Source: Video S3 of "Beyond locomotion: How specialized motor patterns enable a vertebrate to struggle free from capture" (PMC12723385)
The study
The authors film the body movements of Xenopus laevis tadpoles held by the head, record motoneuron activity in immobilised tadpoles, and use these data to drive a 3D biomechanical model of the tadpole.

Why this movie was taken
It is part of the basic description of behaviour in real animals. A wild-type tadpole at stage 37/38 (about 5 mm long) lies dorsal side up in water in a Sylgard-lined dish, its rostral trunk between two fine steel pins set about 1.5 mm apart. Hand-held forceps push the pins together to imitate a predator's grip, for up to a few seconds, and then let go; the pins spring back. Single view through a stereo microscope, ordinary light, no fluorescent marker. Filmed at 240 frames per second and shown 8 times slower; many frames in this file are repeats, so the time per frame is unsure. No clock or scale bar. The large dark shape at the right of the first frame is not identified.

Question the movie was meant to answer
What movements and body shapes does the tadpole make while gripped and after the grip is released, and where does it go?

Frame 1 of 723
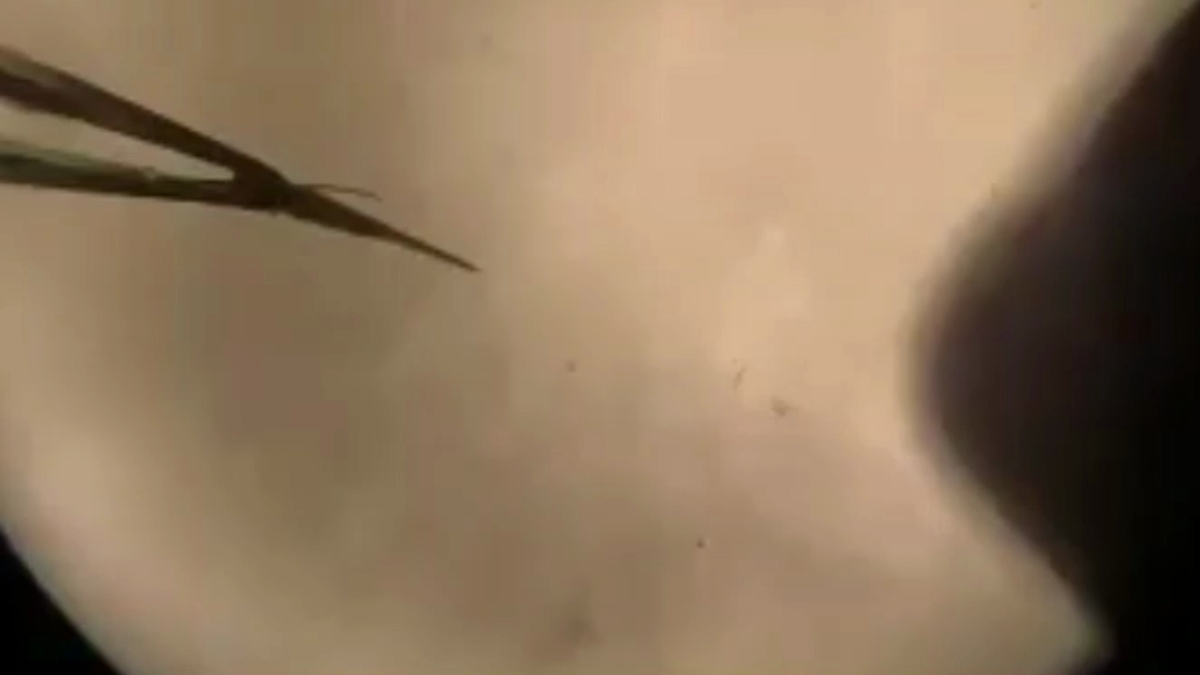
The system is a hatchling Xenopus tadpole whose trunk and tail act as one bending beam: a stiff notochord flanked by segmented myotomes, which spinal motoneurons on each side activate. In earlier work at this stage, Rohon-Beard neurons sense touch to the trunk skin and trigeminal neurons do so for the head. They excite hindbrain and spinal circuits in which commissural inhibition makes the two sides alternate. A brief touch typically evokes swimming, with fast bends of about 10–25 Hz travelling from head to tail. Sustained or repeated stimulation, like a grip, evokes struggling: slower, stronger bends that travel from tail to head. The experiment asks whether a real grip brings out such movements, and what the animal does once it is free.

At this moment the tadpole is probably already between the pins, where the two dark arms, most likely the forceps, converge. The tapered body pointing away from that junction would be its caudal trunk and tail, though the head and pins cannot be separated at this resolution. If so, the tail is nearly straight, with neither flank visibly shortened. That would fit rest or the instant before a response, but a single frame could also catch a beating tail as it passes through the midline, and it cannot show whether the grip has closed.

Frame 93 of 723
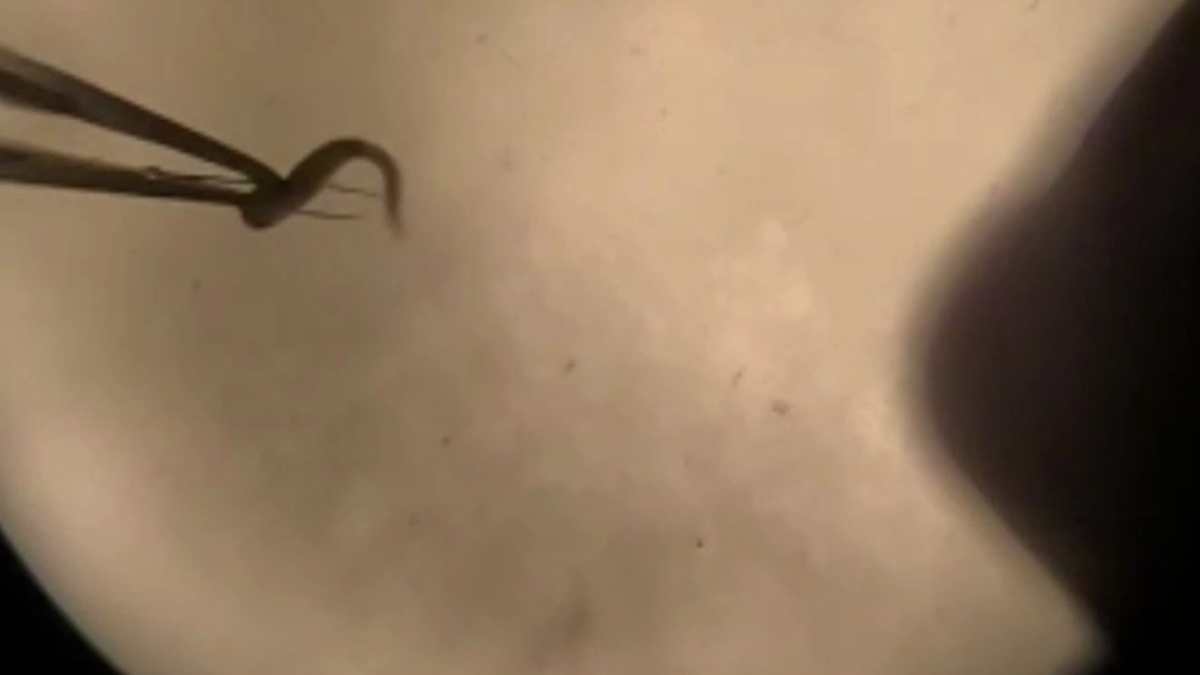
The tadpole has gone from rest to vigorous flexing while still held, and the pattern fits struggling. Its body stayed straight through the opening moments, so the first frame showed a quiet animal, not a beating tail caught at the midline. The first flexion then began in the trunk, spread into the tail and was held for a while as a deep hook toward one flank. After that the body swung from side to side, and it now forms an S, bent one way near the grip and the opposite way further back.

Once this alternation begins, each new bend appears in the tail, moves forward and tightens beside the grip, while the tail behind it straightens and starts the opposite bend. The waves therefore run from tail to head, as struggling does in earlier work, but the opening flexion did not. Sustained skin input probably keeps the motoneurons firing in long, alternating bursts, so many myotomes on one side shorten together. The rounded head end shows on different sides of the pins, so the strong bends also seem to turn the trunk within the grip, which could help pry it loose.

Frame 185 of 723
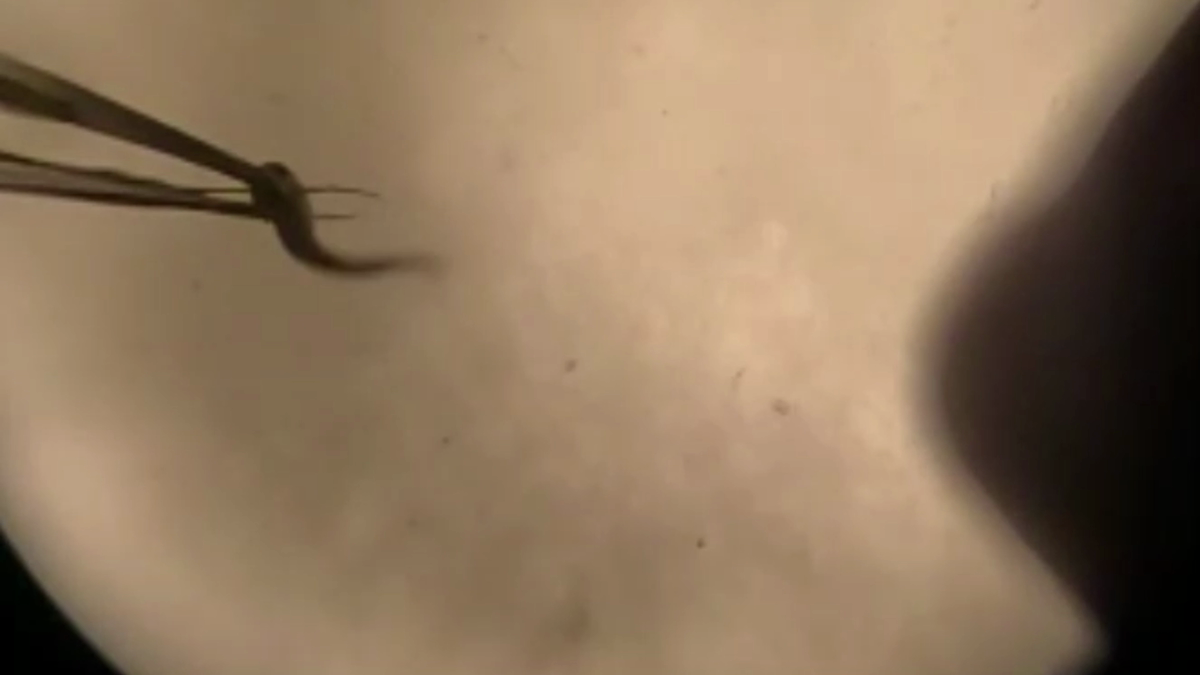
The tadpole is still held and still struggling: the swings persist, with no sign of fatigue or escape. The body now forms roughly the mirror image of its earlier S, with the head tipped to the other side of the pins and the tail curving back the opposite way. In between, it repeatedly folded into a deep bend just behind the grip and reopened into a shallower S. This fits left and right motoneurons continuing to alternate, with sustained skin input probably maintaining the drive. The rhythm is regular, with a full left-right cycle about every 34 frames.

The trunk pivots in the grip, and the head pokes out on one side and then the other. With the trunk pinned, the muscle force probably goes into twisting and levering against the pins, not propulsion.

Bend after bend starts in the tail and moves forward to the grip, so the tail-to-head order repeats cycle after cycle. Drag on a passive tail would make it lag behind the trunk, which is the opposite order, so caudal myotomes probably do shorten first. Repeated frames leave the cycle length in real time unsure.

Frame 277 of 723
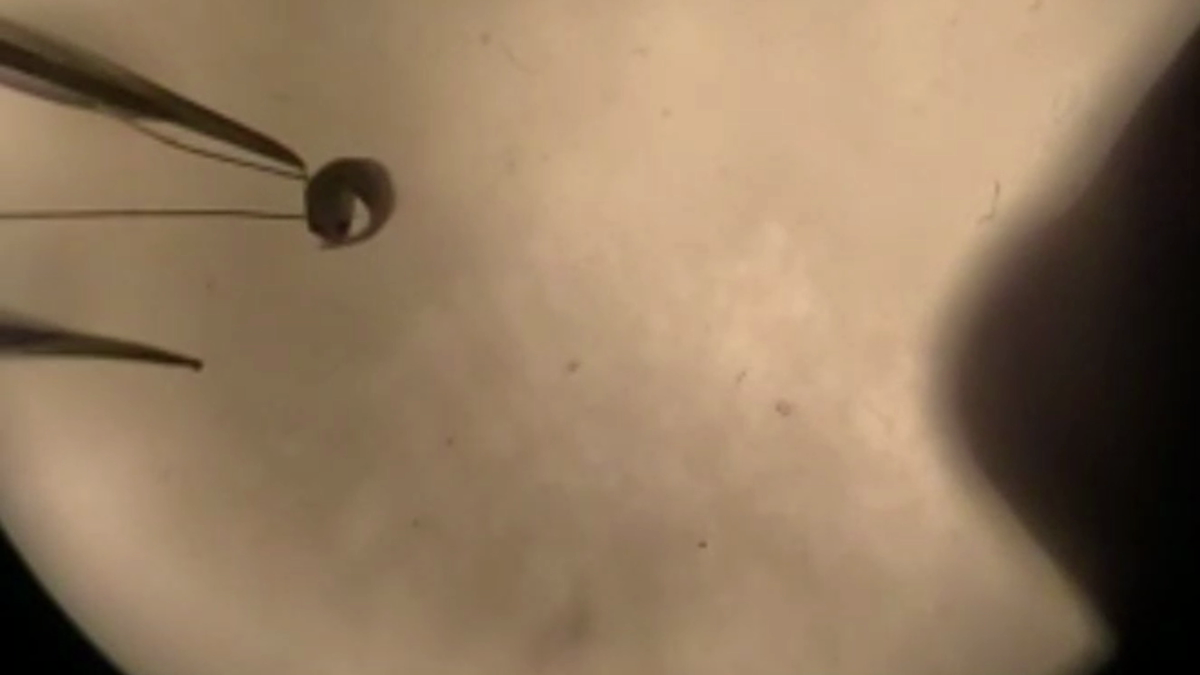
The grip opens in this interval, and the tadpole, no longer squeezed, curls into a tight coil instead of swimming off. Until then it kept struggling, with the head tipping from one side of the pins to the other as the tail swung in S-shaped and hooked bends that ran forward toward the grip. As one forceps arm pulled away, the body passed through a shallow S. The next bend then began in the tail, spread forward and closed the body into a nearly complete ring, with the tail brought round to the head and still beside the pins.

Such a coil requires myotomes along most of one flank to shorten together, probably driven by a long motoneuron burst on that side while commissural inhibition quiets the other. It is tighter than the gripped bends seen so far, probably because the rostral trunk can now flex too. The motor drive thus outlasts the squeeze. The ring forms about one struggling cycle after the previous bend to the same side, so release does not visibly reset the rhythm. That favours struggling carried over by persistent circuit activity. A fresh response to release or continued pin contact remains possible, because one coil cannot exclude them.

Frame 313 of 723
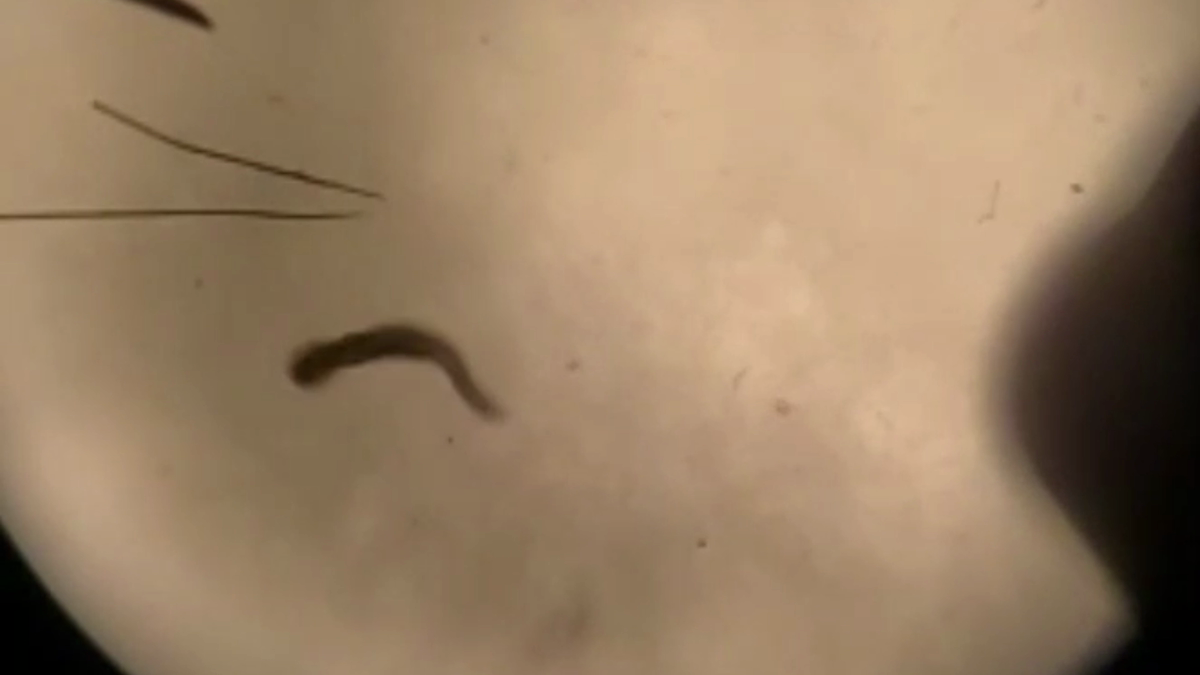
The tadpole is now clear of the pins, yet it keeps flexing strongly. This weakens continued pin contact as the cause of the coiling, though a response triggered by the release remains possible. After opening into an S with its rostral end still at the pin, it folds tightly, comes free and coils again in open water before unrolling into the present shallow S.

Twice the rostral body stays curled while the tail straightens or turns outward. The tail thus seems still to lead the trunk, as it did in the grip, now without a clamp to concentrate curvature at the front, though folded and tilted views leave some doubt. Persistent excitation in the hindbrain and spinal circuits probably sustains these large flexions after the squeeze ends.

The animal shifts sideways by less than a body length, so coiling carries it out of the pins without rapid travel; water stirred by the withdrawing forceps may help. The shallower posture could be a pause between coils or the start of swimming.

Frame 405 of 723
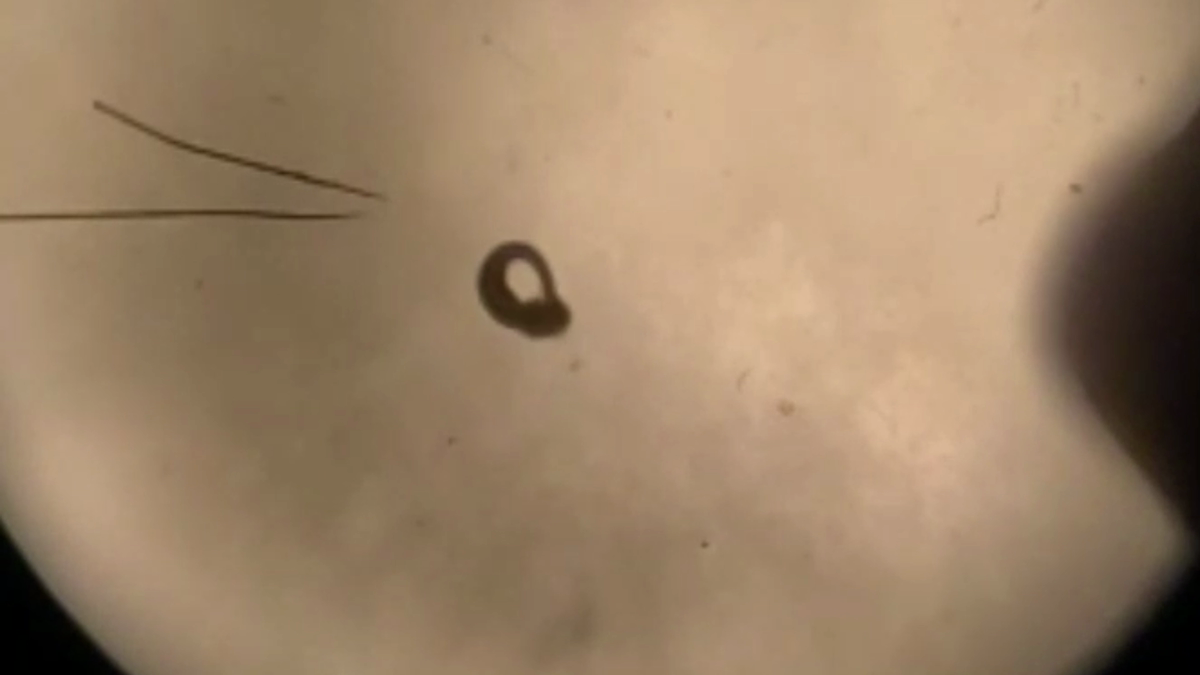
The tadpole keeps coiling in open water, so the shallow S was a pause between flexions, not the start of swimming. It folds tightly about six times in this interval, closing into rings or compact bodies and reopening into S and C shapes, once with its tail near the pin tips, and it now forms another ring. The head-to-tail curve runs in opposite senses in different coils. That fits long motoneuron bursts on alternate sides, although an animal that had flipped over would also look reversed.

The order of bending along the body seems to change. In one early ring the rostral trunk is still straight while the middle of the body curves, but as that ring opens the head end straightens first and the tail stays curled. The tail-led pattern of struggling may therefore be giving way to another once the squeeze has gone, though folded views hide most of the waves.

The compact shapes with no central gap are probably coils seen edge-on as the animal rolls, though a tight hairpin fold is possible. The tadpole drifts only about half a body length, so this looks like tumbling and turning more than propulsion. Persistent excitation in hindbrain and spinal circuits probably sustains the drive; a brush against the pins could have added to it early on, but not obviously to the later coils, which form clear of them.

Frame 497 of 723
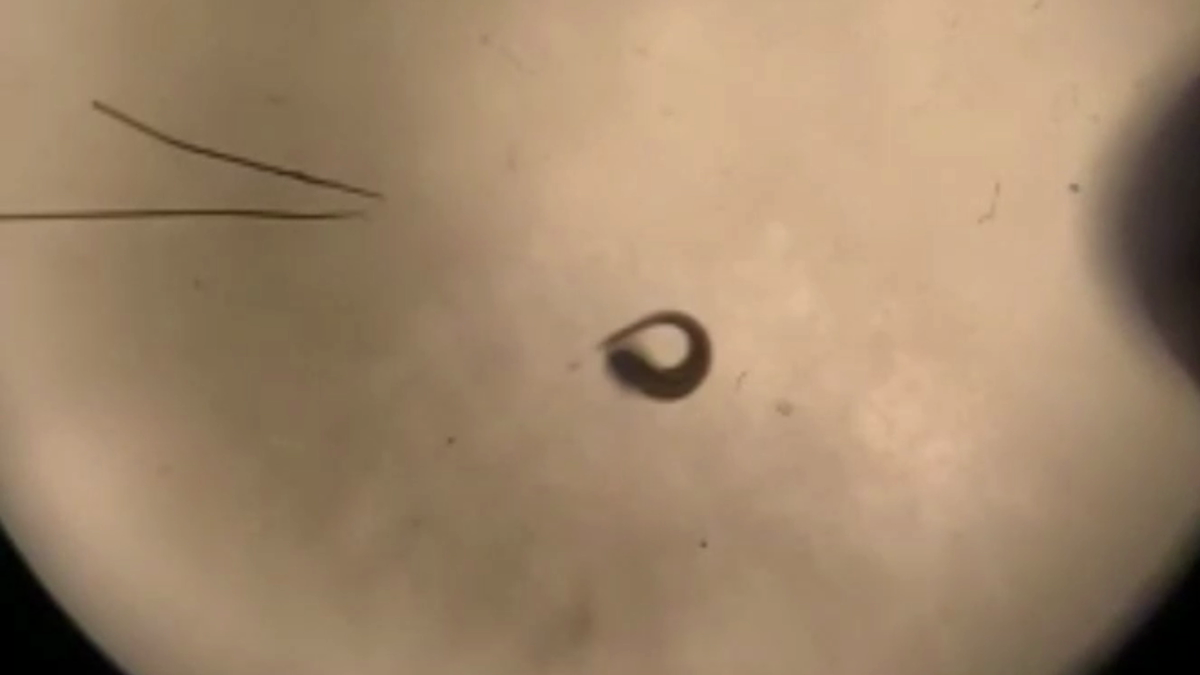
The tadpole is still coiling, with no switch to swimming, although it is now well clear of the pins. It opens one ring and closes another with the opposite head-to-tail sense. It then straightens into a shallow bend, passes through an S and a C, compacts and recoils. These reversals fit long motoneuron bursts on alternate sides, though a rolling body could also look reversed.

Its heading is just as changeable: when open, the head faces away from the pins, then back toward them, then away again. Strong bends of the whole body therefore seem to spin the animal, while its net shift is less than one body length, away from the pins. This could make its path hard for a predator to predict, but that is a guess.

The order of bending is now clearly from head to tail. As one ring opens, the rostral trunk bends to the new side while the tail still carries the old curve, giving an S; the new bend then fills the body and closes the next ring, and when it opens the head end straightens first. Free coiling thus keeps the deep bends of struggling but runs in the direction of swimming. Continued flexing without visible contact favours persistent hindbrain and spinal excitation over ongoing touch.

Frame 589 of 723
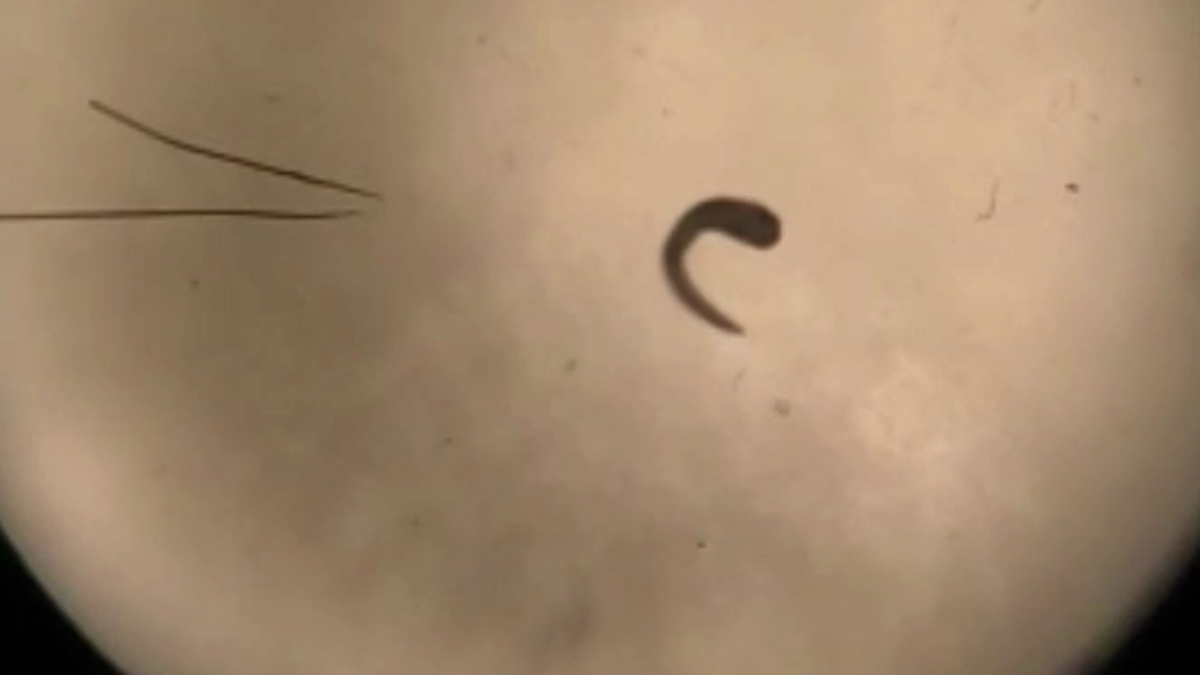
The tadpole is still flexing in open water and rolling as it does so, with no clear change to sustained swimming. Its ring reopens into a deep U of the opposite sense, packs into a compact body and emerges as a C. It then bends, curls and packs again, opens through further C shapes and ends as an open C. In some views the body looks broad, with a paler strip along one edge. That is probably a flank view of the trunk and fin, and it strengthens the earlier idea that compact shapes are coils seen edge-on. Rolling means that a reversed outline need not mark a left–right switch, so alternation remains likely but unproven.

Where the whole body is in view, each bend starts behind the head and slides into the tail; the deep U, for example, moves from trunk to tail as the head straightens. A tail tip turned outward is then the remains of the previous bend. Rostral motoneurons probably fire before caudal ones, as in swimming, but in bursts long enough to fold the body.

The final bends are looser than the rings, perhaps because excitation is waning, but an earlier loosening was followed by renewed coiling. The head swings from facing across the pins' axis to facing away from them, while the animal shifts only about half a body length, so flexion still yields mostly turning.

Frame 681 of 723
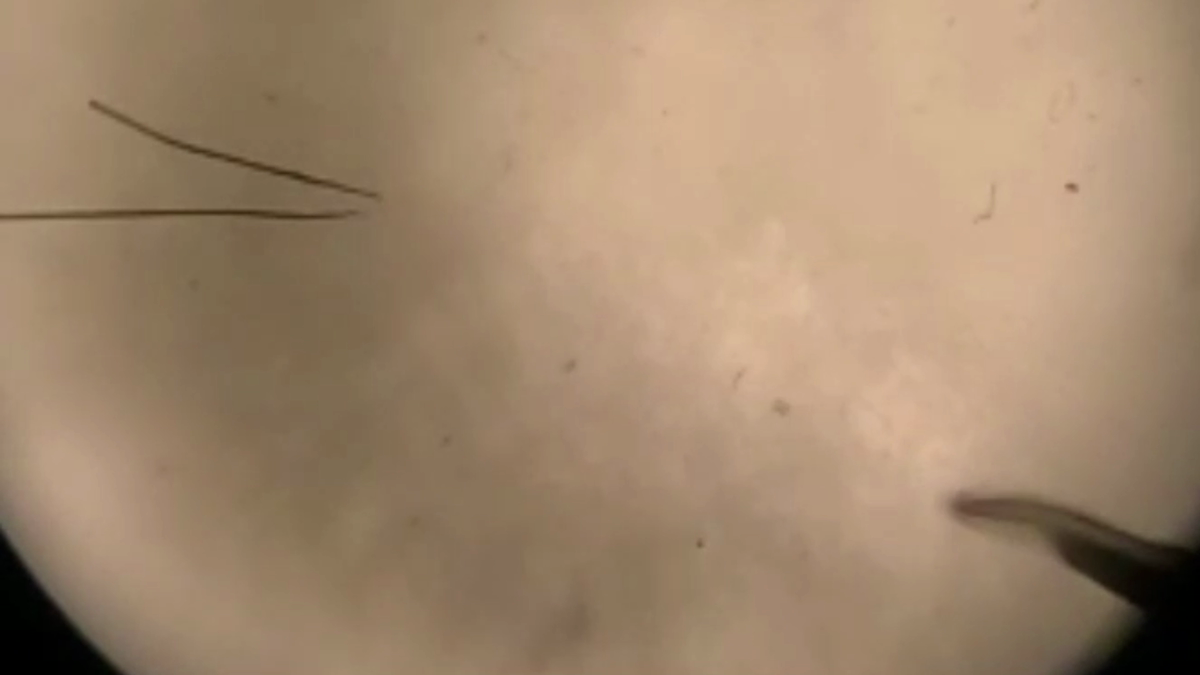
The tadpole now switches from flexing and turning to forward swimming, and leaves the scene head-first, away from the pins. The switch is not immediate. It first makes a deep bend with the head toward the pins, then closes a tight ring of the opposite sense, shows its flank and folds once more. The looser bend at the start of this interval was therefore another pause, not the beginning of the change.

It then straightens out with its head away from the pins, and small alternating bends run from head to tail about every 12 frames per cycle, compared with about 34 in the grip. The animal now gains roughly half a body length per cycle, and its trunk is at the edge of the field, with the paler finned tail trailing.

The coils already ran from head to tail, so what changes here is mainly size and rate: bends become shallower and faster. In earlier work, repeated skin stimulation recruits extra excitatory interneurons for struggling, in which neurons fire many spikes per cycle [PMC5494356]. As such drive fades, the circuit can fall back to brief motoneuron firing, and that probably happens here, since no new contact is visible. Coiling freed and reoriented the animal; swimming carries it away.

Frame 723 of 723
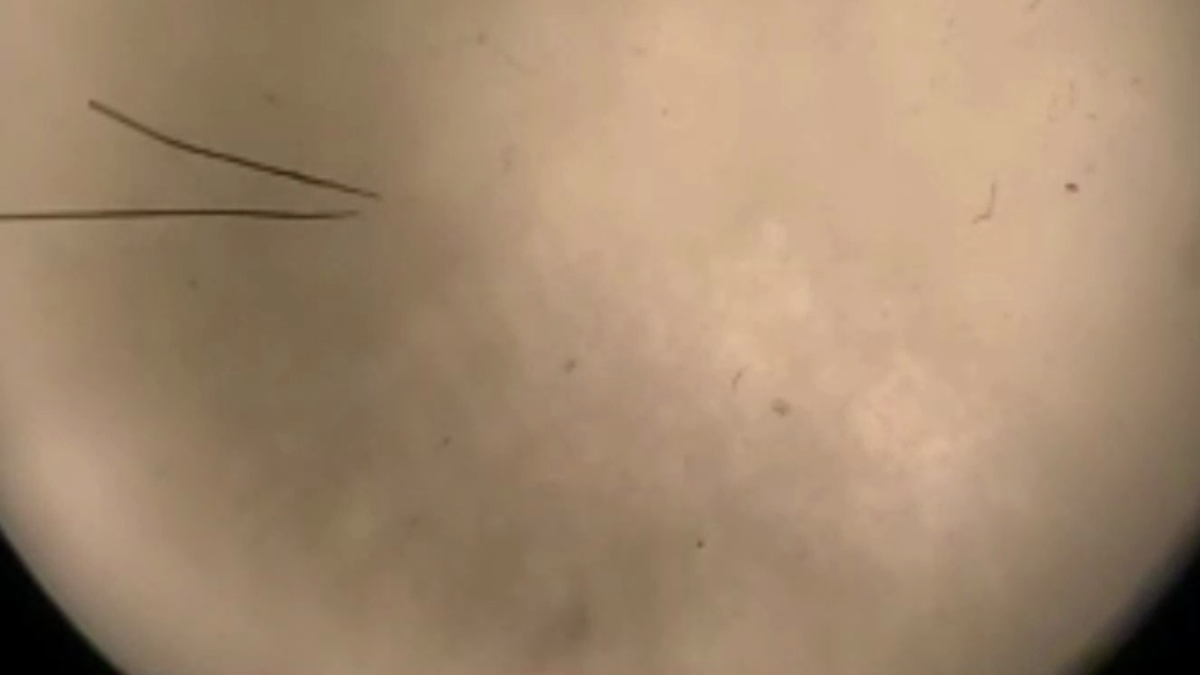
The tadpole completes its escape by swimming head-first out of view, away from the pins, without another coil while it can be seen. The trunk leaves first and the tail follows until nothing of the animal remains. The tail first shows its broad finned flank, then its tip swings sharply aside, and the last part to leave looks thin and curved. That fits a tail still beating while the body rolls back, although less of it is visible each time, so neither beat rate nor wave speed can be measured on this last stretch.

In earlier work at this stage, swimming needs no continued touch: hindbrain and spinal excitatory interneurons re-excite one another and fire on rebound from inhibition between the two sides. Such a self-sustaining rhythm probably carries the animal here.

The tadpole does not return before the recording ends, so the whole sequence is struggling in the grip, coiling and turning after release, then swimming away. How far it swims, and what stops it, lies outside the movie.

